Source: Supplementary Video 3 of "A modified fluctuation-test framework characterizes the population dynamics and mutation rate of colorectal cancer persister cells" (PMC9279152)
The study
The authors combine cell-based assays and mathematical modelling to study persisters, the cancer cells that survive an otherwise lethal targeted therapy without being genetically resistant, in human colorectal cancer lines.

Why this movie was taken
It is one of four live-imaging movies, one per clone. Here DiFi clone B6, sensitive to the anti-EGFR antibody cetuximab, was treated with 100 µg/ml cetuximab for 14 days; the surviving cells were then stained and filmed with the drug kept on. Left: nuclei (NucBlue, blue false colour). Middle: CellEvent reporter of active caspase-3/7, a sign of apoptosis (green false colour). Right: merge. White arrows were added by the authors as a guide to the eye to events of interest. Widefield microscope, 20x objective, one representative field, one image every 45 min; the printed clock, in days, runs from 0.03 to 4.22. Scale bar 200 µm.

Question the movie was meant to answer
What do individual persister cells do over several days under continued drug, in terms of division, death or neither?

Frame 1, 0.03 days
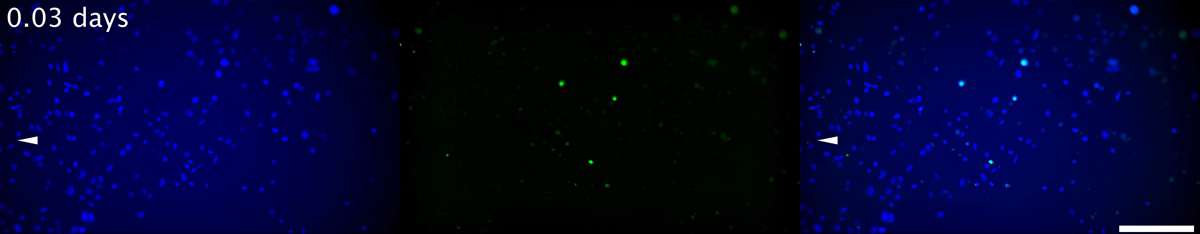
These DiFi colorectal cancer cells are the remnant of a population that has already spent 14 days without normal EGFR signalling. From other work, DiFi carries amplified EGFR and depends on it: the receptor drives ERK and AKT signalling, and blocking it with cetuximab raises pro-apoptotic BIM and lowers the caspase inhibitor survivin (PMC4323007). Most cells therefore arrest or die, while persisters tolerate the loss without a resistance mutation. NucBlue marks DNA in all nuclei. CellEvent becomes fluorescent when caspase-3/7 cuts its DEVD peptide and frees a dye that binds DNA, so it reports commitment to apoptosis. With the drug kept on, the movie asks whether each survivor divides, dies or simply persists.

At the start, survivors lie scattered, singly or in small groups, and the great majority have no clear caspase signal, so they have tolerated the drug so far. Only about four compact nuclei are strongly CellEvent-positive, which shows that apoptosis has not ended; some may have died before staining, since the cleaved dye persists. The fainter specks could be weakly active cells, dying remnants or background. The arrow marks a place at the field's edge, and the few nuclei around it show no obvious caspase activity. One frame cannot separate quiescent from slowly cycling cells.

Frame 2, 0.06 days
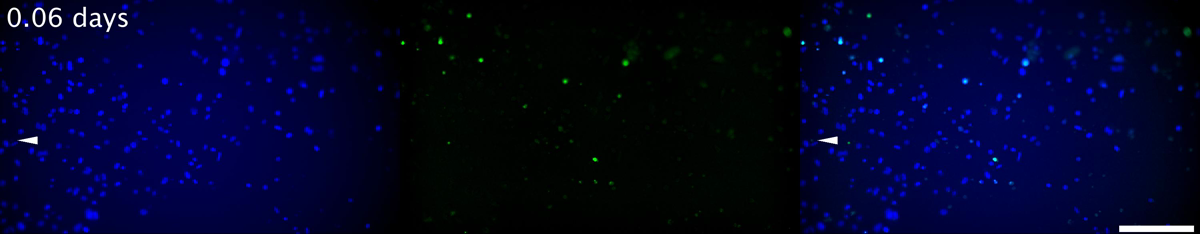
Apoptosis is probably still being triggered in a small fraction of the survivors. Within about 45 minutes, strongly CellEvent-positive bodies rise from about four to eight; several compact ones that also carry DNA appear in a part of the field that previously held only faint signal, and one dim, irregular body brightens in place. From other work, executioner caspases switch on within minutes once mitochondria release cytochrome c, so a jump from dark to bright between two images is plausible. Prolonged loss of EGFR survival signalling would favour this, perhaps through BIM.

The rise is not all new death. Nuclei in general also stain more brightly for DNA and the whole field shifts by about 12 µm, so dye still entering the cells, or a settling focus, probably reveals some bodies that were already positive. Dead cells that have detached could also have drifted in.

Several cells positive at the start remain positive, as expected from retained cleaved dye, while one fades. Most nuclei, including those around the arrow, stay CellEvent-negative, and no division can be resolved.

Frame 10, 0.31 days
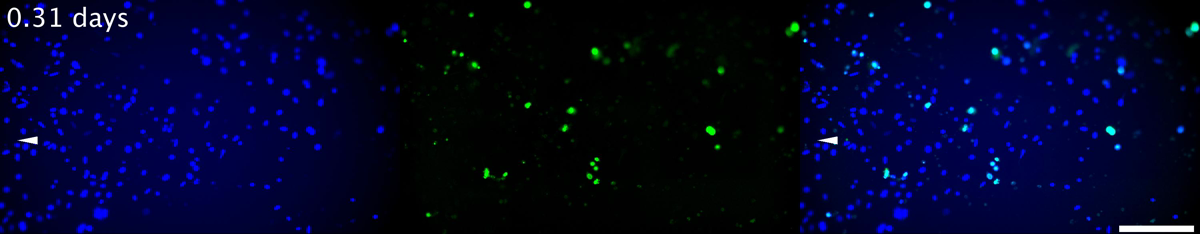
Caspase-positive cells become much more numerous under cetuximab: over about six hours the strongly CellEvent-positive bodies roughly triple, from about eight to 25, most of them within the first three hours, while most nuclei stay negative. NucBlue staining strengthens over the same hours, so part of this early rise is probably dye still loading into cells that were already dying. The later, staggered switches fit real deaths. In other systems a threshold of caspase activity separates cells that live from those that die (PMC4461398); here it is probably set by the balance of BIM and BCL-2-family proteins.

One large body goes from diffuse and weak to intense within a single 45-minute interval, then stays bright in place, fitting abrupt, self-amplifying caspase activation, although settling into focus could sharpen it too. A small cluster gains positive members over several hours. Elsewhere one compact body is intense by 0.12 days, and from 0.19 days an irregular patch lights up about 50 µm away, with faint material between them by 0.25, so more than one dying cell is probably involved.

One positive body shifts steadily across the field, so it is probably a loosely attached dying or dead cell. Negative nuclei migrate around the arrow, and no division can be confirmed.

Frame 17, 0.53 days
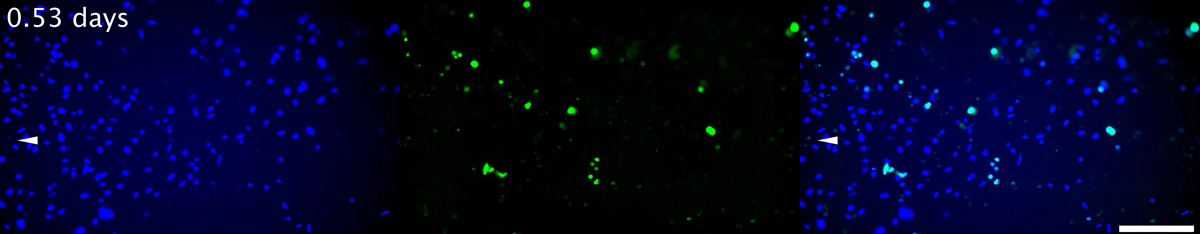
The caspase-positive population is turning over rather than growing as it did before. Over about five hours the number of strongly CellEvent-positive bodies changes little, because losses roughly offset new signals. Cells still commit one at a time: in one touching pair, a nucleus that was negative at 0.44 days is strongly positive at 0.47 while its partner stays negative. One positive body beside a brighter neighbour dims over a few hours and is gone by now, probably because the dying cell lost its membrane integrity and leaked dye, or because it detached. The irregular patch brightens and stays strung out over tens of micrometres as several DNA-bearing bodies joined by fainter material, so it is probably a cluster of dying cells and fragments.

Most CellEvent-negative nuclei keep their size and move independently, closing up with neighbours and separating again. These persisters are therefore alive and motile, even though EGFR is blocked. This shuffling makes a close pair poor evidence of division, and I see no clear mitosis. Near the arrow, one negative nucleus passes beneath the marker and comes out on its other side, while a small, weakly CellEvent-positive body drifts past the tip, probably an apoptotic fragment.

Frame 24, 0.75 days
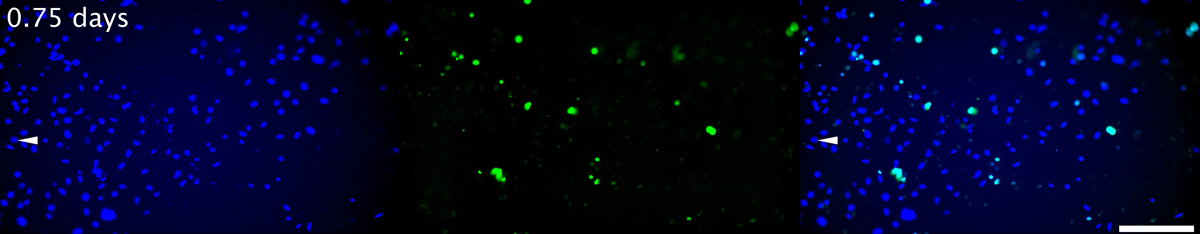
Cell death continues at a low rate while the remains of dead cells are rearranged. One new CellEvent-positive body appears at about 0.66 days where there was no clear signal at 0.59. It looks soft at first, then becomes compact and stays bright in place. That fits a persister switching on caspase-3/7 and condensing its chromatin, although a dying cell settling into focus could look similar. Elsewhere, a positive body dims over about five hours while shifting slightly, so turnover goes on.

The cluster of dying cells and fragments contracts: its DNA bodies draw together into a mass larger than a normal nucleus by 0.72 days, then partly loosen. Neighbouring motile cells may be pushing or gathering the debris; engulfment is possible but cannot be seen here.

A migrating persister has arrived at the arrow. The nucleus that was partly hidden beneath the marker at 0.53 days moves about 30 µm in five hours to lie just off its tip, rounding up to a single, CellEvent-negative outline. Most other survivors likewise persist and move, with no convincing division.

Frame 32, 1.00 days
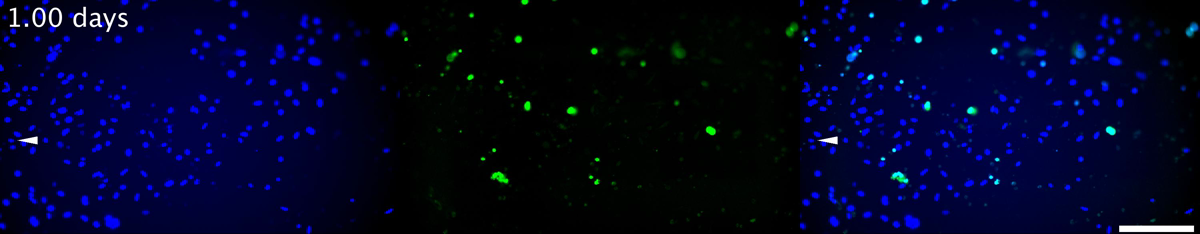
At least one persister is apparently cycling under cetuximab: the arrowed cell very probably divides. Its oval nucleus shrinks and narrows by 0.84 to 0.88 days, as expected of chromatin condensing into a metaphase plate seen edge-on. By 0.91 days two small DNA bodies lie side by side, split across the plate's long axis. They are further apart at 0.97 and still present at 1.00, small like newly formed daughter nuclei. Apoptotic fragmentation could also give small bodies, but neither shows clear CellEvent signal, so mitosis is the better reading, although the arrow partly hides the area.

This cell therefore probably completed S phase and assembled a spindle with EGFR blocked, perhaps using residual ERK signalling or another growth-factor receptor. One division does not show resistance, since persisters may cycle slowly and rarely.

Most other survivors only move, while a few strong caspase-positive bodies stay put. Several weaker positive specks fade or shift, and the cluster of dying cells tightens again.

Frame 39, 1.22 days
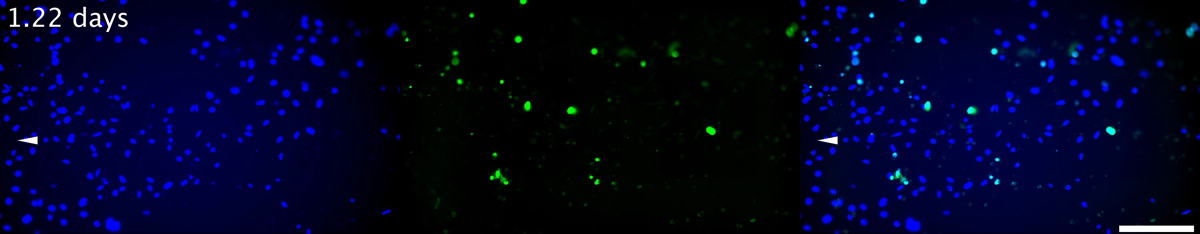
The arrowed cell's apparent division now looks productive. Its two presumed daughters can be followed from image to image as they migrate away from the arrow toward the field's edge, separating to about 30 µm by 1.1 days and then drawing closer again. Their nuclei remain whole and without clear CellEvent signal, and they look larger by 1.22 days, as expected if chromatin decondensed after mitosis. About seven hours on, this strongly favours mitosis over apoptotic fragmentation. Whether either daughter will cycle again, arrest or die is still open.

Nearby, a large, irregular nucleus with a small CellEvent-positive body attached to it narrows into a bar at 1.12 days and is broad again by 1.19. It is probably being deformed as the cell moves, carrying a scrap of debris with it, or is two overlapping nuclei.

Caspase activation shows no new wave. Several strongly positive bodies stay in place, probably dead cells retaining cleaved dye. The cluster of dying cells loosens by 1.03 days into separate bodies, and an elongated weakly positive patch resolves into a changing string of beads, fitting debris that breaks up or is pushed around by motile neighbours. I see no second convincing division.

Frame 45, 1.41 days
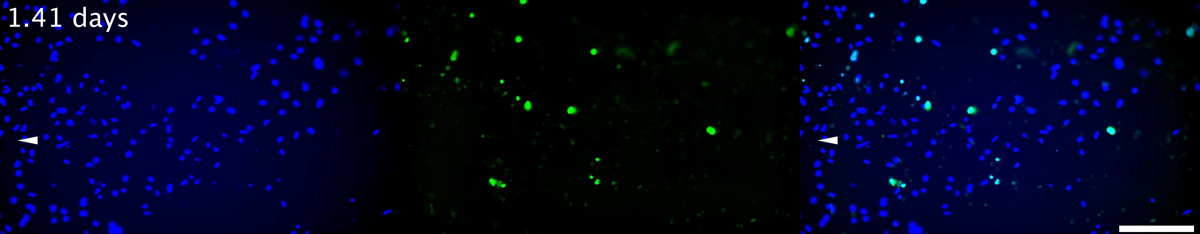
The arrowed cell's presumed daughters are alive about 12 hours after division: both can still be followed, have migrated back past the arrow tip and in among their neighbours, and stay whole and without clear CellEvent signal.

Close by, the large nucleus that narrowed briefly at 1.12 days does so again. By 1.31 to 1.34 days it is a thin, straight, CellEvent-negative bar about 35 µm long, roughly twice the width of neighbouring nuclei, and it persists to 1.41 without separating. An edge-on metaphase plate could look like a bar, but having already narrowed and broadened within hours, this is more likely a nucleus squeezed during migration, or overlapping nuclei. The positive debris that rode on it has been left behind.

At least one persister dies: a faintly positive body becomes intense within one 45-minute interval at 1.38 days, fitting abrupt caspase-3/7 activation. Another body, which had brightened gradually since about 0.56 days, collapses to near nothing at the same time, probably by lysis or detachment. Other strong bodies mostly stay put and the cluster of dying cells compacts again, so debris turnover still outweighs new death.

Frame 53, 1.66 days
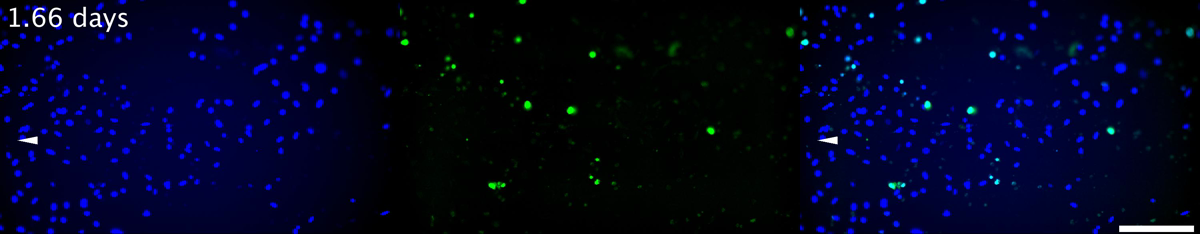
The bar-shaped nucleus did not produce two daughters. It shortens soon after 1.41 days and by 1.50 is one oval nucleus, which then stretches again as it moves, still whole at 1.66. This favours an interphase nucleus deformed during migration, or overlapping nuclei, over a metaphase plate; mitotic slippage, exit without segregation, cannot be excluded. The small DNA body beside it did not come from it: that body lay in almost the same place for many hours before the bar moved next to it, and it stays there as the nucleus leaves. It is therefore debris or a separate small cell, not a micronucleus.

The presumed daughters are still alive about 18 hours after division, whole and CellEvent-negative; they have moved some 60 µm apart, one toward the field's edge and the other against an older neighbour.

Apoptosis continues at a low rate. One small CellEvent-positive body roughly triples in area in place over about five hours, probably accumulating cleaved dye in a dying cell, although settling into focus is possible. The body that lit up at 1.38 days fades away by about 1.63, and an elongated positive patch separates into small bodies, so remains are being lost. Most other survivors neither divide nor die.

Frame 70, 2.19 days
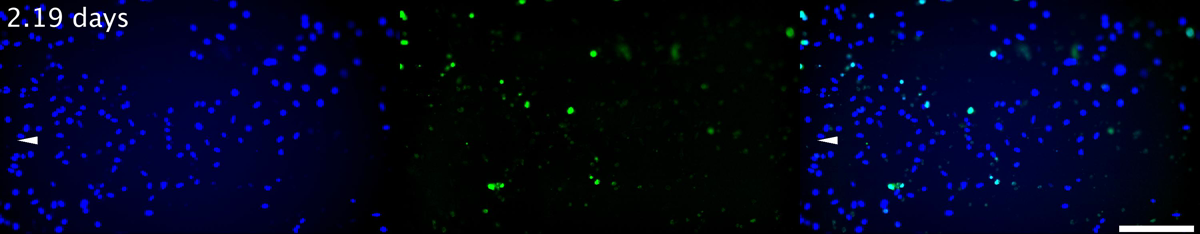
The surviving population is mostly persisting and moving, while its apoptotic remnants fade. The number of CellEvent-negative nuclei hardly changes over about 13 hours, and strong caspase-positive bodies stay near 20. One large body shrinks steadily, from about 1.6 days onward, another dims gradually in place, and a third becomes barely detectable. Dead cells are probably fragmenting, detaching or leaking dye, so this decline reflects loss of remains, not recovery of live cells. New signal is rare: a few positive bodies appear at the field's edge, where dead cells could have drifted in.

Beside the arrow, nuclei gather into a tight group around 2.09 days and partly separate by 2.19, so crowding here reflects motility, not proliferation. One nucleus in this group gains a faint CellEvent signal from about 2.0 days that strengthens slowly, perhaps a cell drifting toward caspase activation.

The former bar-shaped nucleus stretches again by 1.75, then shortens without dividing, strengthening the migration reading. The presumed daughters remain viable: one can be followed throughout as a small negative nucleus, while the other passes into the tight group, where its identity is only probable. I see no convincing second division.

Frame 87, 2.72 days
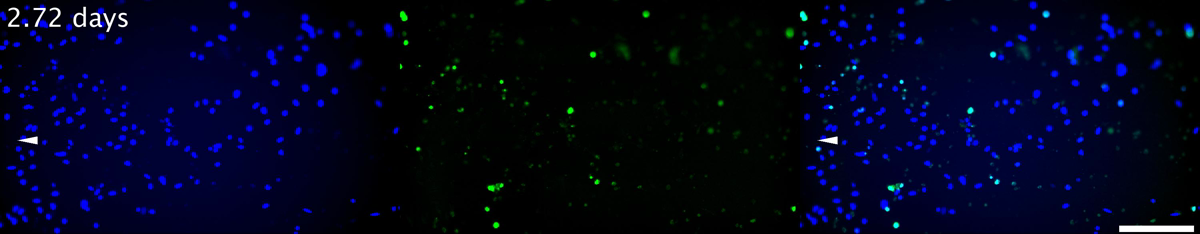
Apoptosis picks up again in a small minority of persisters. By 2.28 days, about two hours into this interval, new CellEvent-positive bodies appear at the field's lower edge, below the long-standing cluster of dying cells, and another near the upper edge. They stay bright to 2.72, which fits late caspase-3/7 activation with retained dye, although bodies first seen near an edge could have drifted in. A clearer death unfolds beside the arrow: the nucleus that turned faintly positive at about 2.0 days brightens steadily and is plainly positive by 2.72, still round and moving apart from its group. Its signal builds over some 16 hours, much slower than the abrupt switches seen elsewhere. CellEvent-negative nuclei begin to fall in number, from about 143 to 128. Tolerance is therefore not permanent for every survivor, probably because each drifts toward its own death threshold.

That dying cell is not one of the presumed daughters: it is an older neighbour. Both presumed daughters appear whole and negative, one of them lying next to it. The nuclei pack tightly at 2.28 and then disperse, and one migrates past the arrow by 2.72, so changing neighbours here reflect movement, not division. The former bar-shaped nucleus stretches again by 2.62 without splitting. Most persisters remain viable, motile and undivided.

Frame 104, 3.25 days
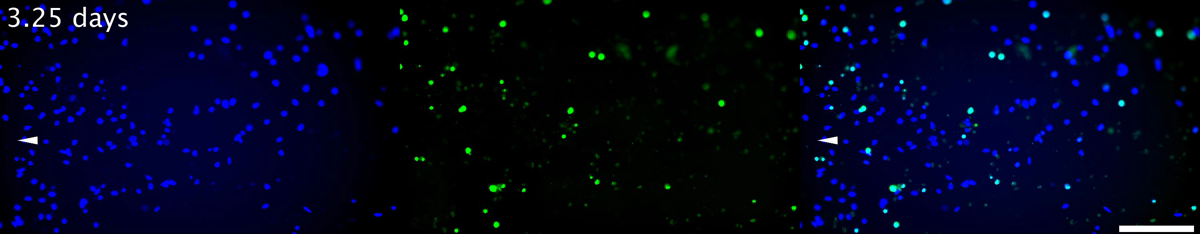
Caspase activation reaches its fastest late pace, though each cell still commits separately: strongly CellEvent-positive bodies rise from about 25 to 40 in 13 hours, and CellEvent-negative nuclei fall further. One nucleus with weak signal at 2.81 days is compact and intense by 2.91; a new positive body appears beside a long-positive one by 2.97, and others brighten elsewhere between 2.97 and 3.16. Most stay bright in place, fitting abrupt caspase-3/7 activation with retained dye. Prolonged cetuximab exposure is probably eroding survival margins cell by cell, although cumulative imaging or dye stress could contribute.

Death has probably reached the arrowed lineage. The older neighbour beside the arrow becomes intense by 2.94, and the nucleus next to it, probably one presumed daughter, gains signal from about 2.9 days and stays positive beside it. These are two cells, not one breaking up. The link to the division rests on following that nucleus through a crowded group. The other presumed daughter is still whole and negative at 3.25, so dividing has not given both cells the same fate so far.

Close to the former bar-shaped nucleus, the small DNA body that had lain almost still for two days turns intensely positive in one interval at 2.97 days, so it was probably a small cell, not inert debris. The large nucleus itself stays negative. I see no convincing new division.

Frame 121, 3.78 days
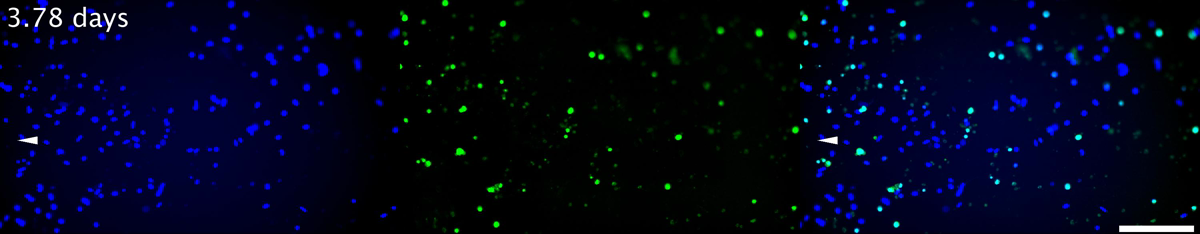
Caspase activation continues cell by cell, adding about ten apparent new deaths in 13 hours, while CellEvent-negative nuclei fall to about 100. The second presumed daughter of the arrowed cell is among them. Its small nucleus, followed since the division, is negative at 3.25 days, turns positive at 3.31 and is intense by 3.44, about 2.4 days after mitosis. It lies beside the two bodies already positive there, so the three are separate cells that died in turn. If both lineage links hold, a persister that divided under cetuximab left no survivors here, its daughters dying roughly 10 hours apart.

The large, repeatedly stretching nucleus also appears to die: it is still negative at 3.31, and by 3.34 it and the positive body touching it form one compact, strongly positive mass.

One nucleus in a close pair has only faint signal until 3.41 days and is intense by 3.44, while its neighbour remains negative. Others brighten over several hours. Adjacent cells sharing drug and medium therefore have different fates, which fits cell-intrinsic apoptotic thresholds, probably set by BCL-2-family balance.

Remains are still being lost: one long-bright body fades after 3.53. Most remaining persisters stay alive and motile, with no convincing division.

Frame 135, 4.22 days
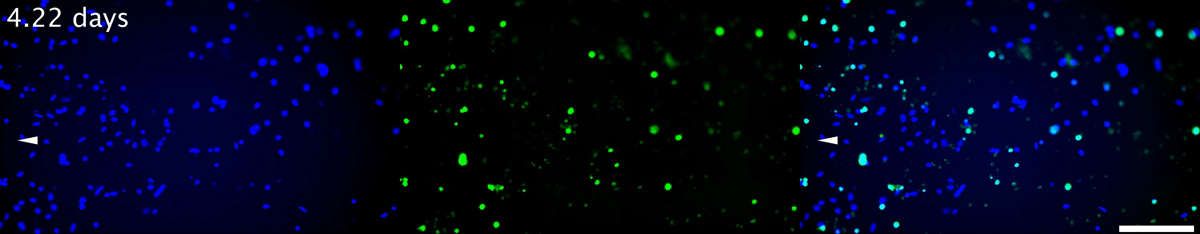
Caspase activation goes on to the end at a steady pace, still one persister at a time: strongly CellEvent-positive bodies rise from about 49 to 56 in about ten hours, and CellEvent-negative nuclei fall to about 90. Three neighbouring nuclei near the upper edge turn intense at different times between about 3.8 and 4.1 days. Elsewhere one is already bright by 3.84, and a large nucleus or overlapping group becomes positive, still soft and over visible DNA, only in the last image. The longer cetuximab lasts, the more survivors probably cross their apoptotic threshold, although accumulated imaging stress cannot be excluded.

The three dead cells beside the arrow, which probably include both presumed daughters, travel and turn as one unit to the field's edge with negative nuclei against them, so motile neighbours probably drag the attached remains. The large positive mass becomes smoother and bigger, fitting swelling in late death or another cell joining it. In the cluster of dying cells, a body swells by 3.94, then leaves only fragments by 4.16, perhaps lysed or detached.

Over four days, this field shows one very probable division, whose daughters probably both died, a growing minority of deaths and a majority of cells doing neither: drug-tolerant, but not permanently safe.

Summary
DiFi cells depend on EGFR signalling for cycling and for restraining apoptosis (known from other work; in DiFi, cetuximab raises BIM and lowers survivin, PMC4323007). These persisters had already survived 14 days of cetuximab. At 0.03 days most nuclei lack clear CellEvent signal. Strongly positive bodies rise from about 4 to 25 by 0.31 days, partly real death and probably partly dye still loading, and then gains and losses nearly balance. Between about 0.81 and 0.97 days a cell that has migrated to the arrow condenses its chromatin and splits into two CellEvent-negative daughters. From about 1.0 to 2.2 days few new deaths appear, the number of negative nuclei stays near 145, and older remains fade while negative nuclei keep moving. Caspase activation resumes around 2.3 days, is most frequent from 2.7 to 3.25 and continues steadily to 4.22 days, usually one cell at a time and sometimes beside a negative neighbour. Strong bodies reach about 56, and CellEvent-negative nuclei fall to about 90. This fits individual apoptotic thresholds, probably set by BCL-2-family balance, being crossed as drug exposure lengthens. Retained dye and drifting remains mean that the number of positive bodies is not a count of deaths.

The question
The movie answers partly. Individual persisters show all three fates: a rare division (0.81 to 1.00 days), asynchronous death (for example nuclei turning positive at 2.81 to 2.91, 3.31 to 3.44 and 3.8 to 4.1 days), and, most often, neither. Fates can follow one another: one daughter, followed since mitosis, turns caspase-positive about 2.4 days later, and the other probably does so some 10 hours earlier. Persistence without division is the commonest visible outcome, with death a large, growing minority. Death is shown most clearly by signal that rises and stays over a nucleus. The division is well supported by the sequence of condensation, splitting and regrowth; the first daughter death is less secure, because that nucleus passes through a crowded group. Images 45 minutes apart could miss mitoses, and one field without an untreated control cannot give division or death rates.

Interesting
Caspase activation increases late. Survival margins may erode with time on drug, or dye and light stress may add up. A companion clone (B3) filmed in the same way also loses negative nuclei mainly after about 2.7 days, which fits either cause. I am sure of the increase, but not of its cause. Tracking cells with and without drug, dye and frequent illumination, plus BH3 profiling, would separate these.

A persister's division did not rescue its line: both daughters probably died. Cycling under EGFR blockade may itself be costly, or this may be chance in one family. My confidence is moderate. Lineage tracking of many dividing and non-dividing persisters would test it.

Persisters stay motile, and nearby remains move with them. The three dead cells near the arrow travel as a unit from about 3.84 to 4.22 days. Survivors may push or engulf dead neighbours. Motility is clear, but engulfment is a guess. Membrane and pH-sensitive debris labels would test it.

One large nucleus narrows into a bar several times (1.12, 1.31 to 1.44 and again later) without separating, and appears to turn caspase-positive at about 3.34 days. Migration or overlap is likeliest, but mitotic slippage in a polyploid cell is possible; my confidence is low. H2B and FUCCI reporters imaged every few minutes, with DNA-content measurement, would decide.

